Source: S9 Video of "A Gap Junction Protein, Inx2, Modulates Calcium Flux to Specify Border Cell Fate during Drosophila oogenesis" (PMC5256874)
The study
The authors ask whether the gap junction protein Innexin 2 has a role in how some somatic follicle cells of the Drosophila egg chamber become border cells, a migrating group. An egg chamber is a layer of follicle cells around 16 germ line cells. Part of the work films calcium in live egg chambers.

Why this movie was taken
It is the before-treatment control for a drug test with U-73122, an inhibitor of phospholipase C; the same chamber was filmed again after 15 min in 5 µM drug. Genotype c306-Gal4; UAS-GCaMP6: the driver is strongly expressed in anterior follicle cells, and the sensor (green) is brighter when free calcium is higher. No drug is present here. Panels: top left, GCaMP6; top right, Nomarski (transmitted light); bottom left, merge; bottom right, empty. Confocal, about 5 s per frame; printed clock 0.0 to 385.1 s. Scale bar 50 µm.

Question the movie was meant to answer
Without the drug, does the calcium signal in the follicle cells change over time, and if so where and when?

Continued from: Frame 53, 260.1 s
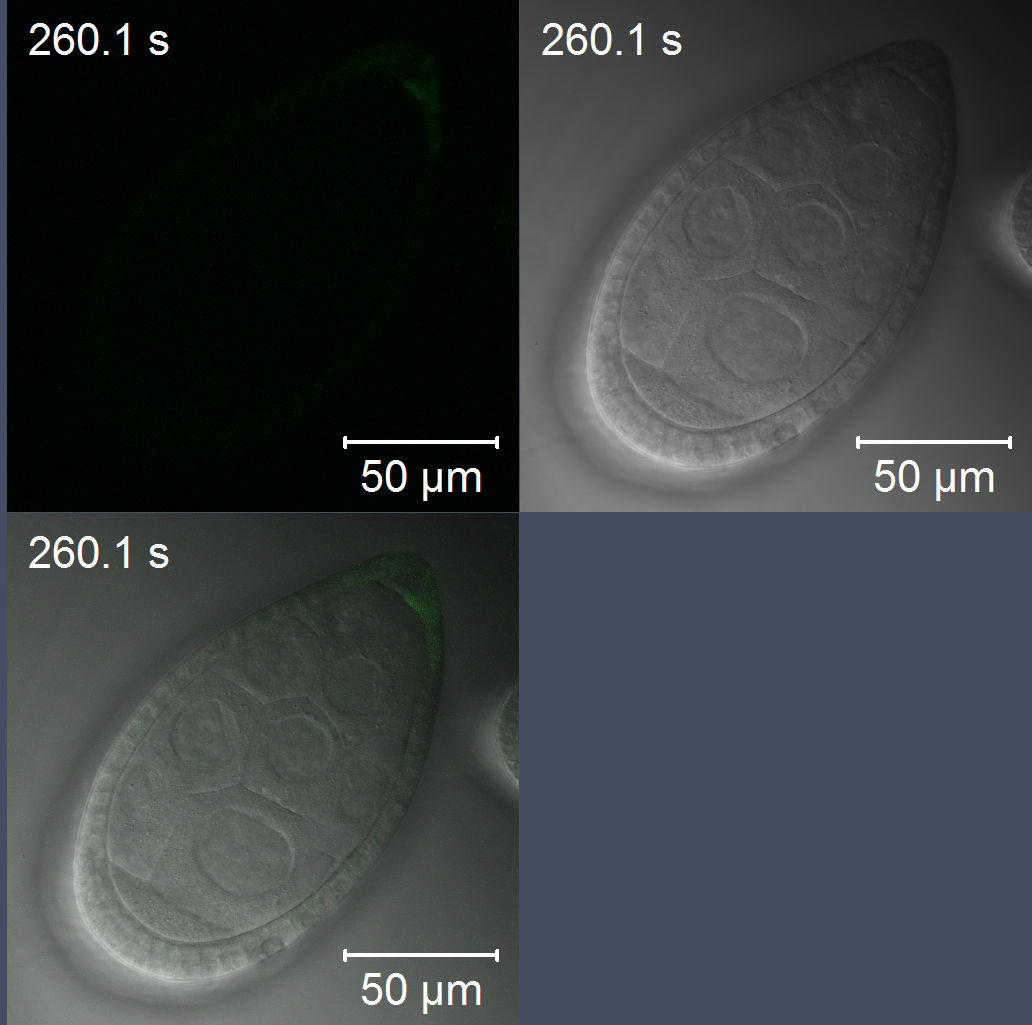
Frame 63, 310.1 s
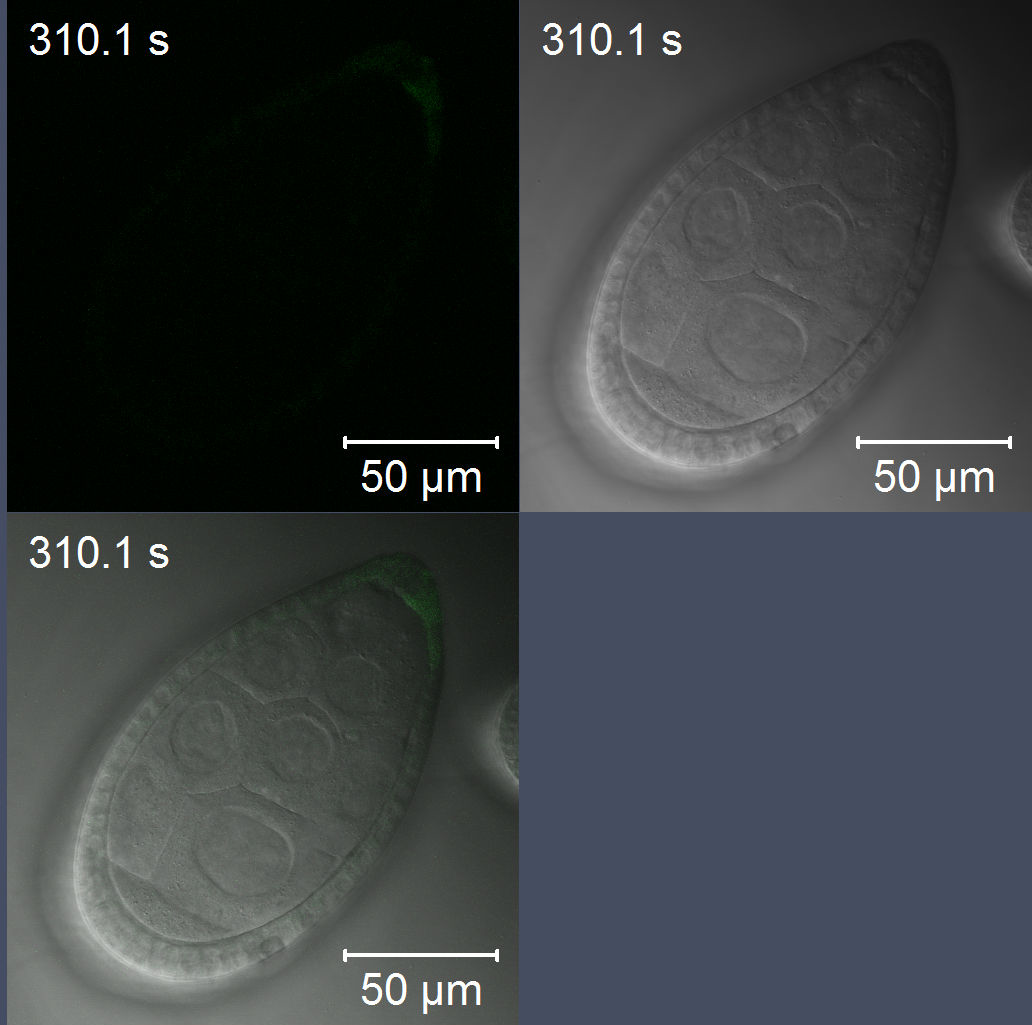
The anterior follicle cells stay quiet for another 50 s, with no calcium release at the flank, tip or opposite shoulder. The flank cell or small group keeps its modest GCaMP6 excess, and the small differences across the cap are within flicker.

The tip cell has now been silent for about two minutes, although its two flares came only 30 s apart, and the flank has not released again for about four minutes. Release here is therefore irregular rather than paced by a steady clock. IP3 may be staying below the level that lets receptors fire together, since the tip cell recovered much sooner before, but neither IP3 nor store filling is measured.

The anterior margin is drawing slowly inward, by less than 1 µm, and the inner border of the tip becomes indented, while the deeper nurse cell nuclei hold their places. The tip cell is still visible as a faint spot, so its silence is probably real. For the drug comparison, a short quiet recording alone would not show that phospholipase C inhibition had stopped the signals.

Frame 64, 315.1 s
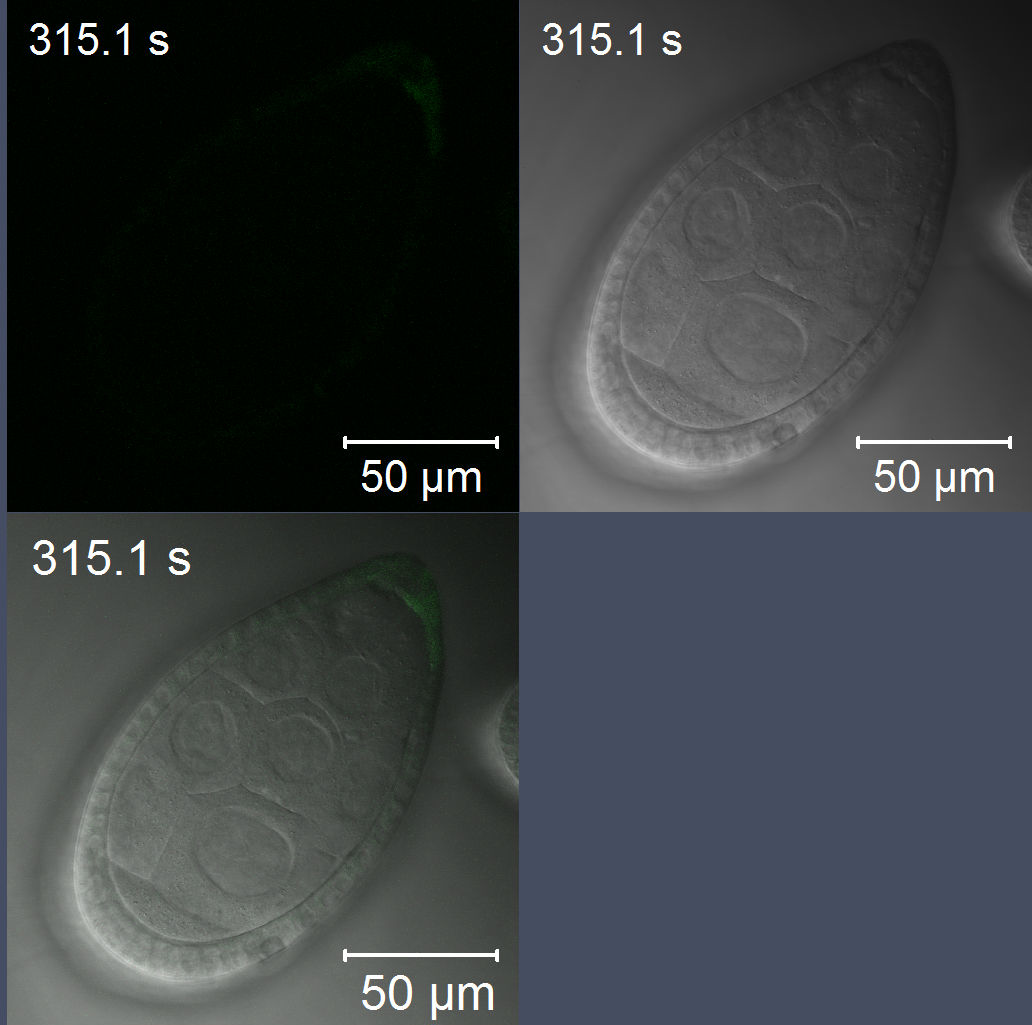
The anterior follicle cells show no visible change in calcium over these 5 s. The flank cell or small group keeps its modest GCaMP6 excess, and the tip and opposite shoulder show no new peak, with differences across the cap no larger than flicker. Since the tip's earlier release became bright within about 5 s, a similar one starting just after 310 s would probably be visible by now if the cell is still in the optical section.

The flank's steady level again fits a resting balance between store leak and pumping, with release probably below its trigger point. The nurse cell outlines also hold still, so focus drift adds little over this step, and the quiet at the flank is probably real.

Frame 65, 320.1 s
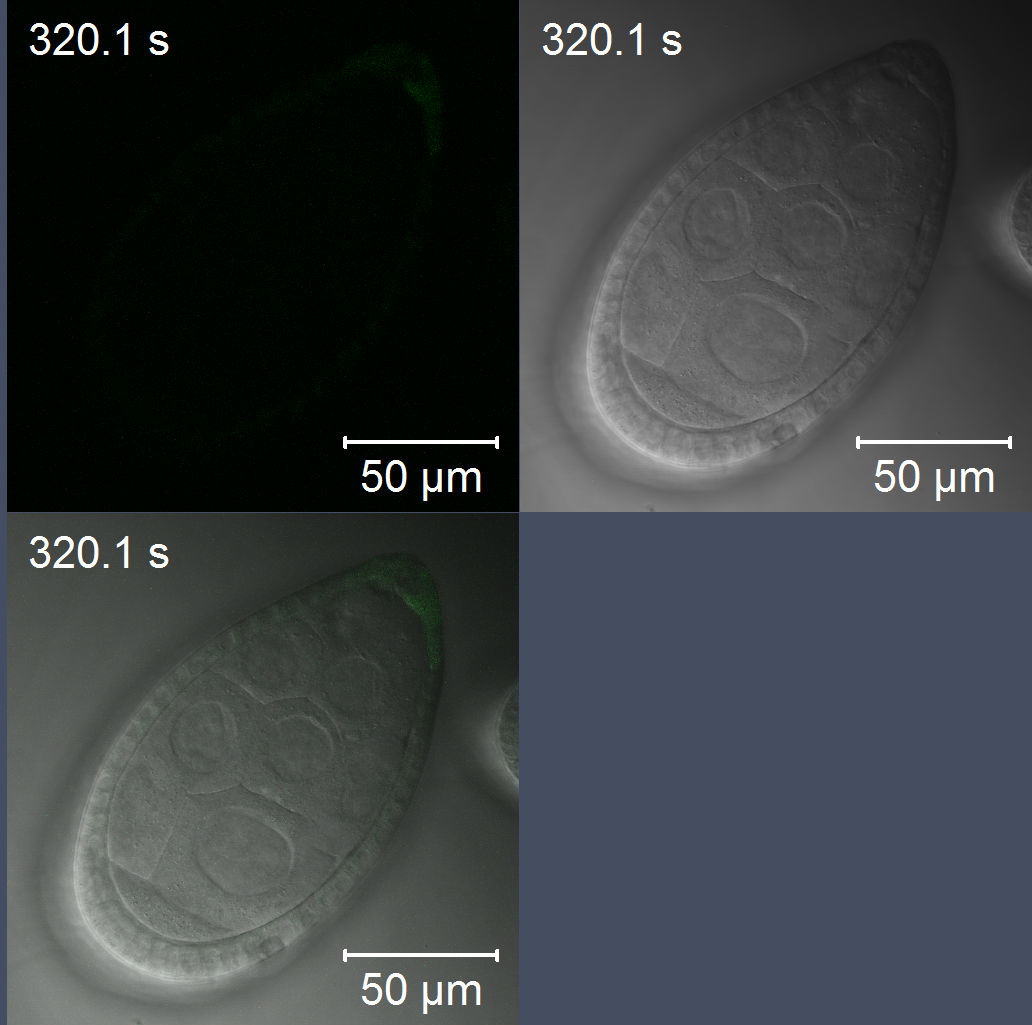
The anterior follicle cells still show no calcium release. The flank cell or small group keeps the GCaMP6 level it had 5 s ago, including in its thicker part next to the tip. The tip and opposite shoulder show no distinct peak, and the nurse cell outlines hold still, so a focus change is unlikely to be hiding a large rise.

A new release would be hard to overlook by now: the tip's first flare rose more than sixfold and the shoulder's spike more than fivefold within a single frame. Nothing here suggests even a slow start, so IP3 receptors probably stay mostly closed and pumps keep up with the small leak from the stores.

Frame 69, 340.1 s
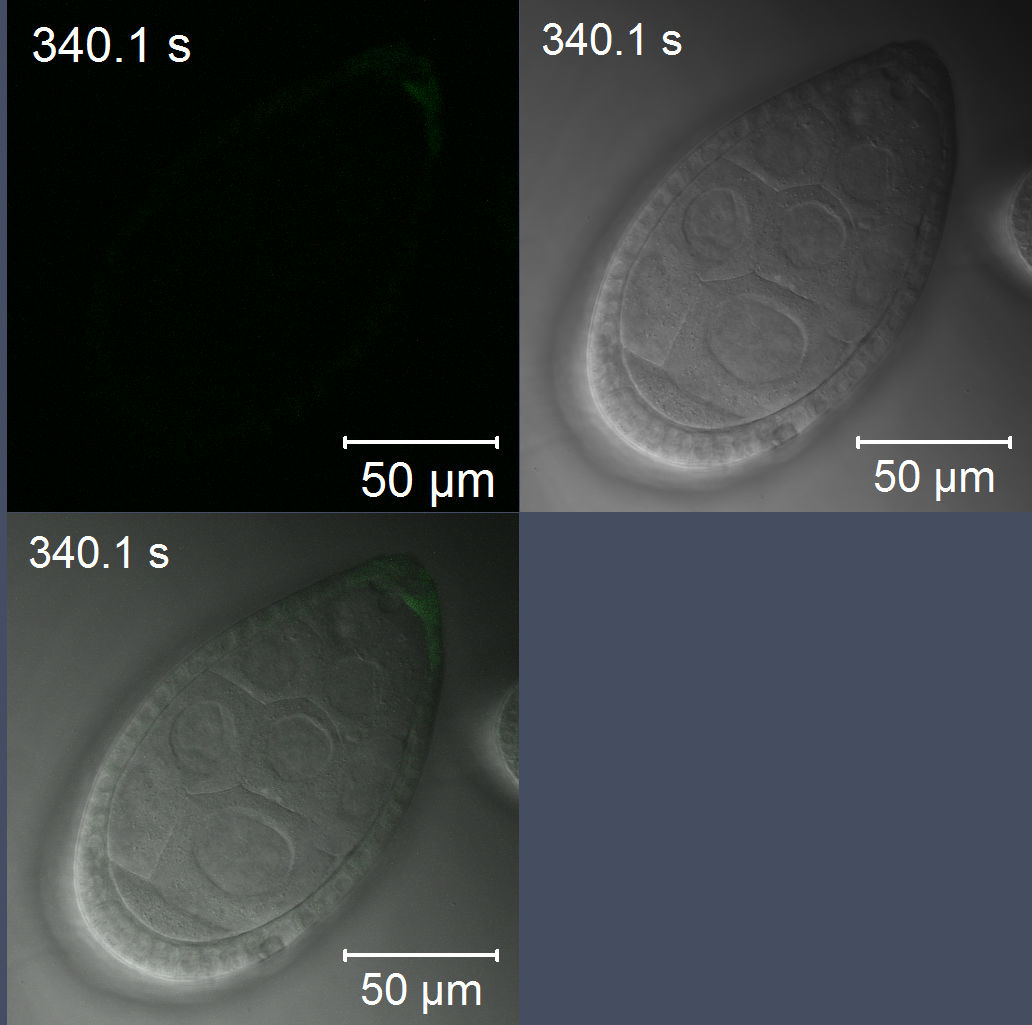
The anterior follicle cells stay at their resting calcium level over these 20 s. The flank cell or small group fluctuates slightly, including in the thick part reaching inward toward the nurse cells, but its GCaMP6 signal at 340 s is no higher than at many earlier quiet moments, and neither the tip nor the opposite shoulder fires.

What does change is the shape of the anterior tip. Its margin has drawn inward by roughly 1 µm since about 210 s, and its inner border with the nurse cell is becoming more deeply indented, while the deeper nurse cell nuclei hardly move. This slow reshaping could be follicle cells shifting or contracting at the tip, or the anterior nurse cell changing its surface. A local tilt of the chamber remains possible. It goes on without any visible calcium rise, so a calcium spike is not needed at that moment for the movement.

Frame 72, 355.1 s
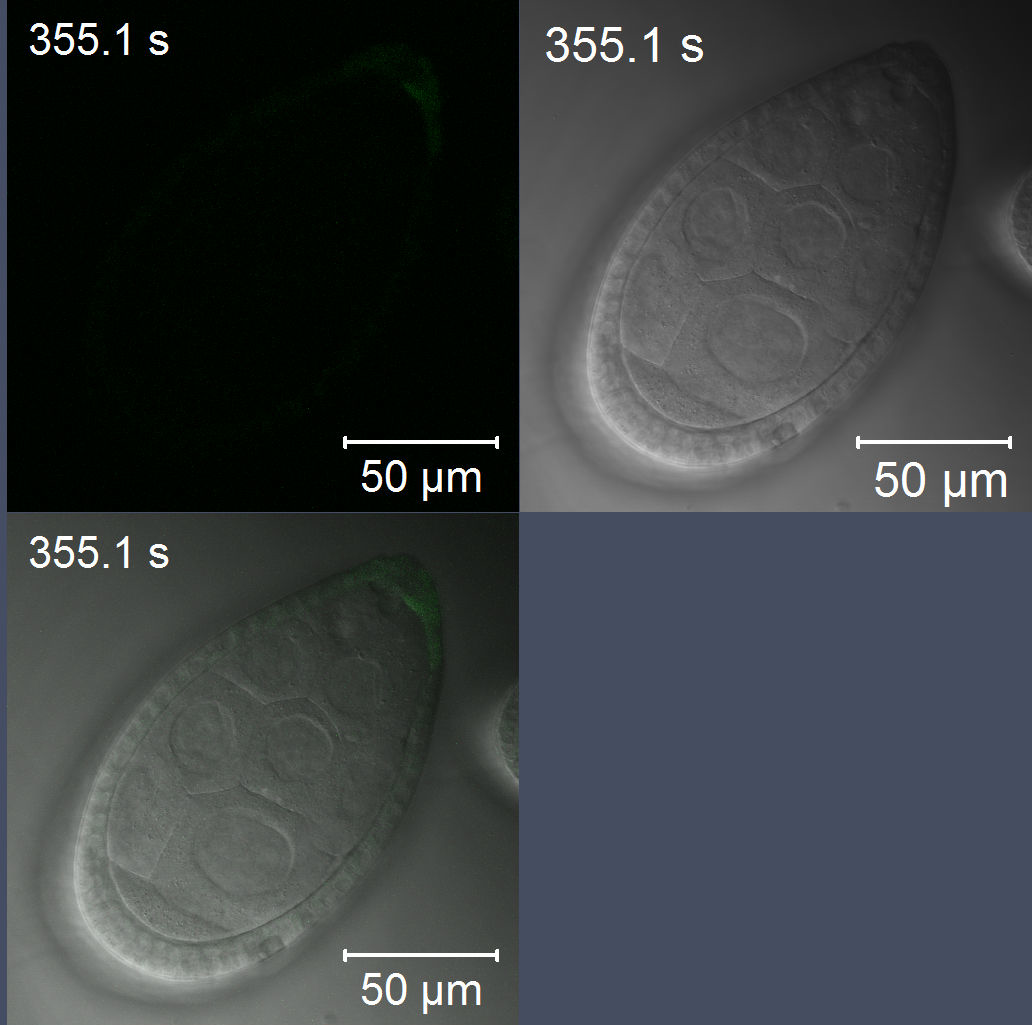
The anterior follicle cells stay close to their low calcium level. The flank cell or small group keeps its modest GCaMP6 excess within flicker from 340 to 355 s, in its inward-reaching part and along its tapering far end alike, so no release starts there. No cell at the tip or opposite shoulder stands out, and nothing shows calcium passing between neighbours.

The flank has now gone nearly five minutes without another episode and the tip cell nearly three, although that cell flared twice within 30 s. This drug-free quiet further shows that releases are sporadic: IP3 probably stays below the level at which receptors recruit one another. The tip cell can still be made out as a faint spot, a little farther inward than before, so its silence is probably not an effect of leaving the optical section.

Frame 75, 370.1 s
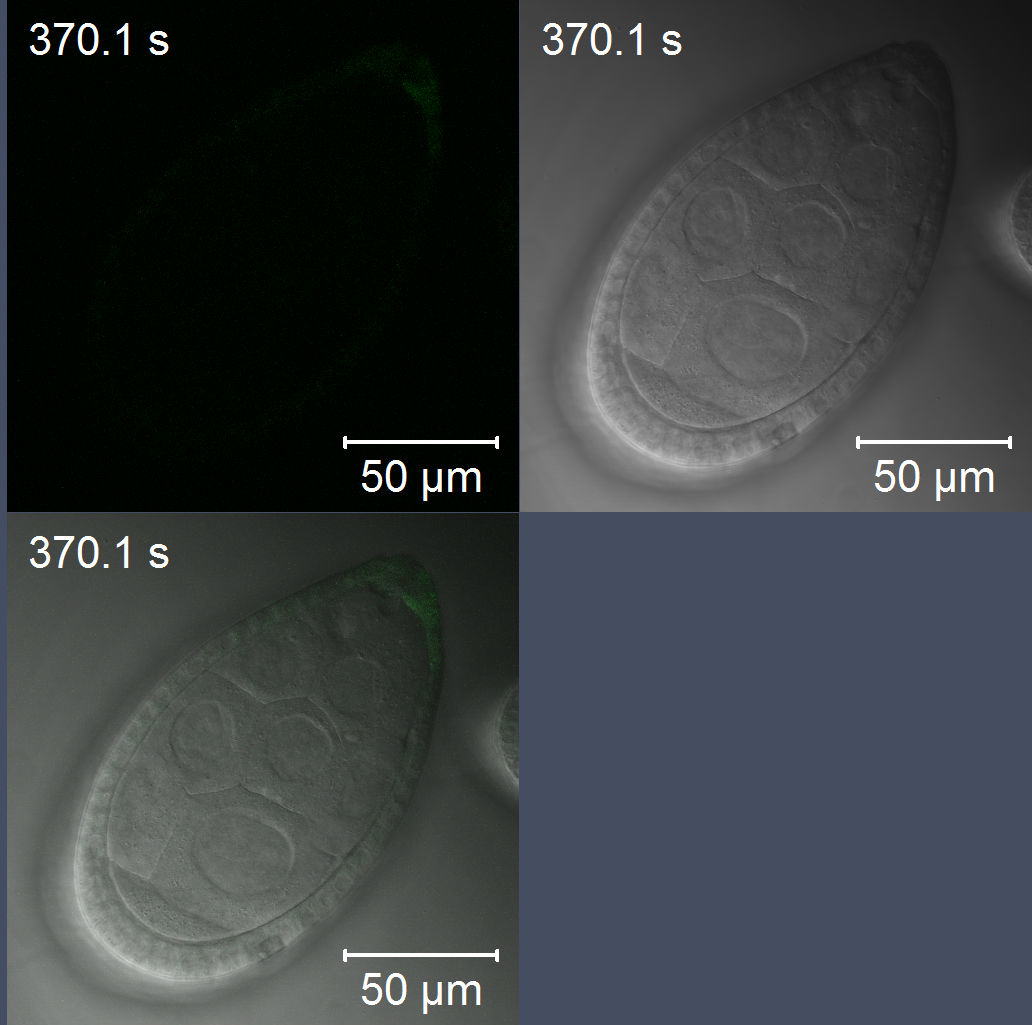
The anterior follicle cells stay at their low calcium level for another 15 s, with no release at the flank, tip or opposite shoulder. The flank cell or small group keeps its modest GCaMP6 excess, and its inward-reaching part varies no more at 360 to 370 s than in other quiet frames. Leak from the stores and pumping therefore still seem balanced.

The opposite shoulder and the cap between it and the tip hold their level too, so there is no evidence of coupling to read here. The nurse cell nuclei hold nearly still, so the flank's quiet is probably real. It has not released for about five minutes without the drug, and the tip cell for about three, so a drug-treated recording of similar length with few signals would be weak evidence of inhibition by itself.

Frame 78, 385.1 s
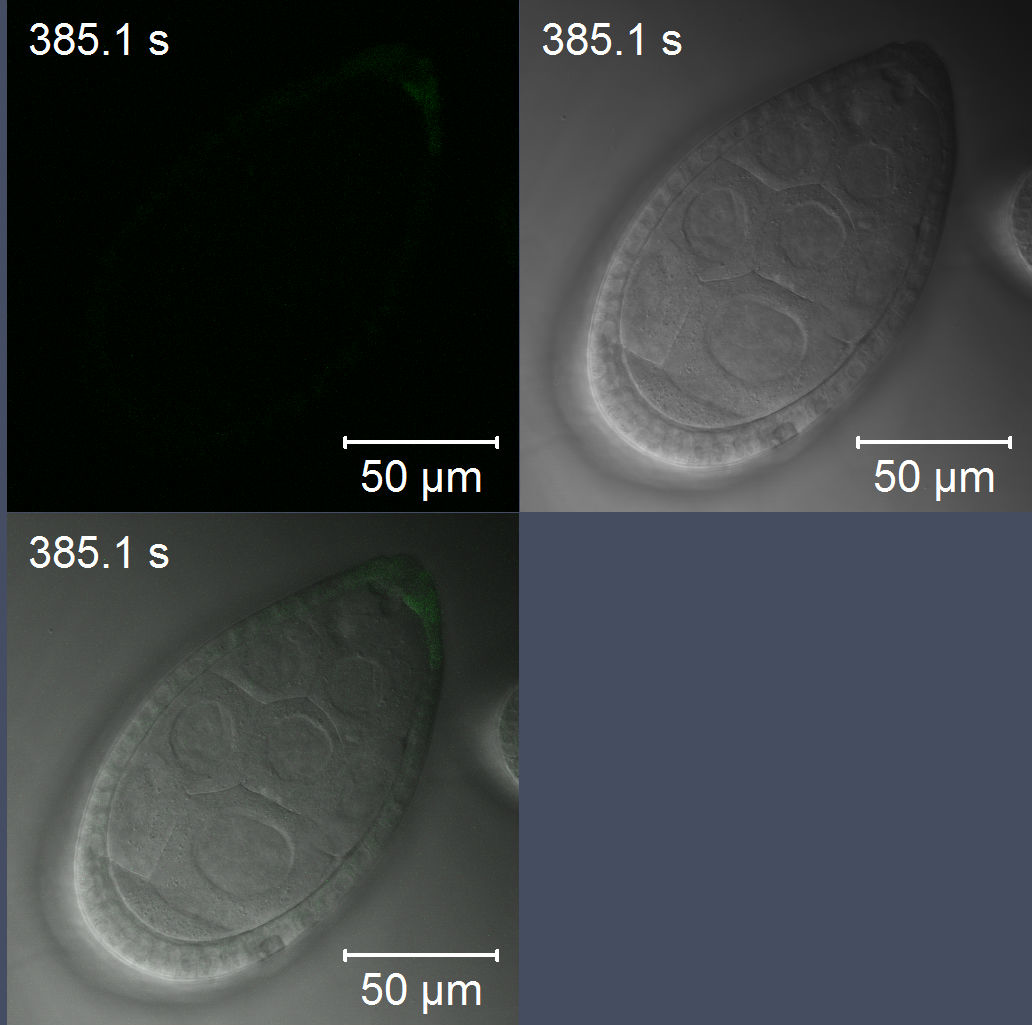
The anterior follicle cells end the recording at their low calcium level, with no new release at the flank, tip or opposite shoulder over these last 15 s. The flank cell or small group keeps its modest GCaMP6 excess within flicker. At the inner border of the tip, a rounded bulge toward the nurse cell is now clear. It carries little GCaMP6 signal, so whether follicle cells or the nurse cell form it is open.

Without the drug, calcium in this chamber does change, but only locally and irregularly: a long flank episode ending by about 65 s, a brief spike on the opposite shoulder at 75 s, a tip flare from 145 s that reaches the nearest edge of the flank, a second tip flare at 175 s, then more than three minutes of quiet. The first tip flare is compatible with gap-junction passage but does not prove it, and phospholipase C involvement is untested here. Because the chamber had already fallen quiet before treatment, silence after U-73122 would need more chambers and untreated time controls to be convincing.

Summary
Follicle cells at the anterior of this egg chamber raise free calcium in separate, local episodes. In many cells, IP3 opens endoplasmic reticulum channels, calcium promotes further opening, and pumps restore the resting level; gap junctions can pass IP3 or calcium to neighbours. The movie shows only the calcium changes, so this mechanism is inferred.

At 0 s a flank cell or small group beside the tip was already high. Its upper part dipped by 15 s and recovered by 25 to 30 s, while its posterior limb climbed until about 50 s; all parts then fell by 65 s, leaving a slow tail to about 105 s. A cell on the opposite shoulder spiked more than fivefold at 75 s and was back near rest by 85 to 90 s. At 145 s a compact tip spot about 5 µm across, probably one small cell or part of one, became more than six times brighter; at 150 s the strip beside it and the flank's nearest edge rose, but the main body of the flank hardly did. The spot flared again, alone, at 175 s and was low by 190 s. No release followed through 385.1 s, while the flank kept a modest excess over most of the cap. Late in the recording the anterior tip drew inward by about 1 µm and a bulge formed at its inner border, without a calcium rise.

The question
Yes: without the drug, the calcium signal changes over time, in a few anterior follicle cells. The flank is high at 0 s and low by 65 s; the shoulder spikes at 75 s; the tip spot fires at 145 s and again at 175 s, and is low by 190 s. Frames at 260.1, 340.1 and 385.1 s show the later quiet. The movie answers clearly that change occurs at the flank, shoulder and tip, but only partly for the whole epithelium: c306 is strongest anteriorly, one optical section was filmed, and spikes shorter than 5 s could be missed. It cannot show that phospholipase C or gap junctions are responsible. The paired recording in the drug shows no comparable event, but this chamber had been quiet for over three minutes before treatment.

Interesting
1. The tip spot fired twice, 30 s apart. The first flare was followed within about 5 s by a rise in the adjoining strip and the flank's nearest edge, fading with distance; the second stayed in the spot. Small amounts of IP3 or calcium might cross to neighbours only when release is large enough, or the strip may belong to the same cell. Confidence in the events is high; in the cause, low. Faster imaging with polar cell and membrane markers, IP3 uncaging in the tip cell and Innexin 2 knockdown in follicle cells would test it.

2. Durations differ widely: at least 50 s at the flank, about 10 s at the shoulder, and about 15 s near peak, then one frame, at the tip. IP3 supply or store filling may set duration. Confidence in the difference is high; in the cause, low. Simultaneous store-calcium and IP3 sensors would help.

3. The flank kept a modest excess for over three minutes with hardly any decay. It could reflect higher resting calcium, more sensor or a thicker cell in the section. Confidence that it persists is high; that it is calcium, low. A ratiometric sensor or a co-expressed calcium-insensitive fluorophore with z-stacks would separate these.

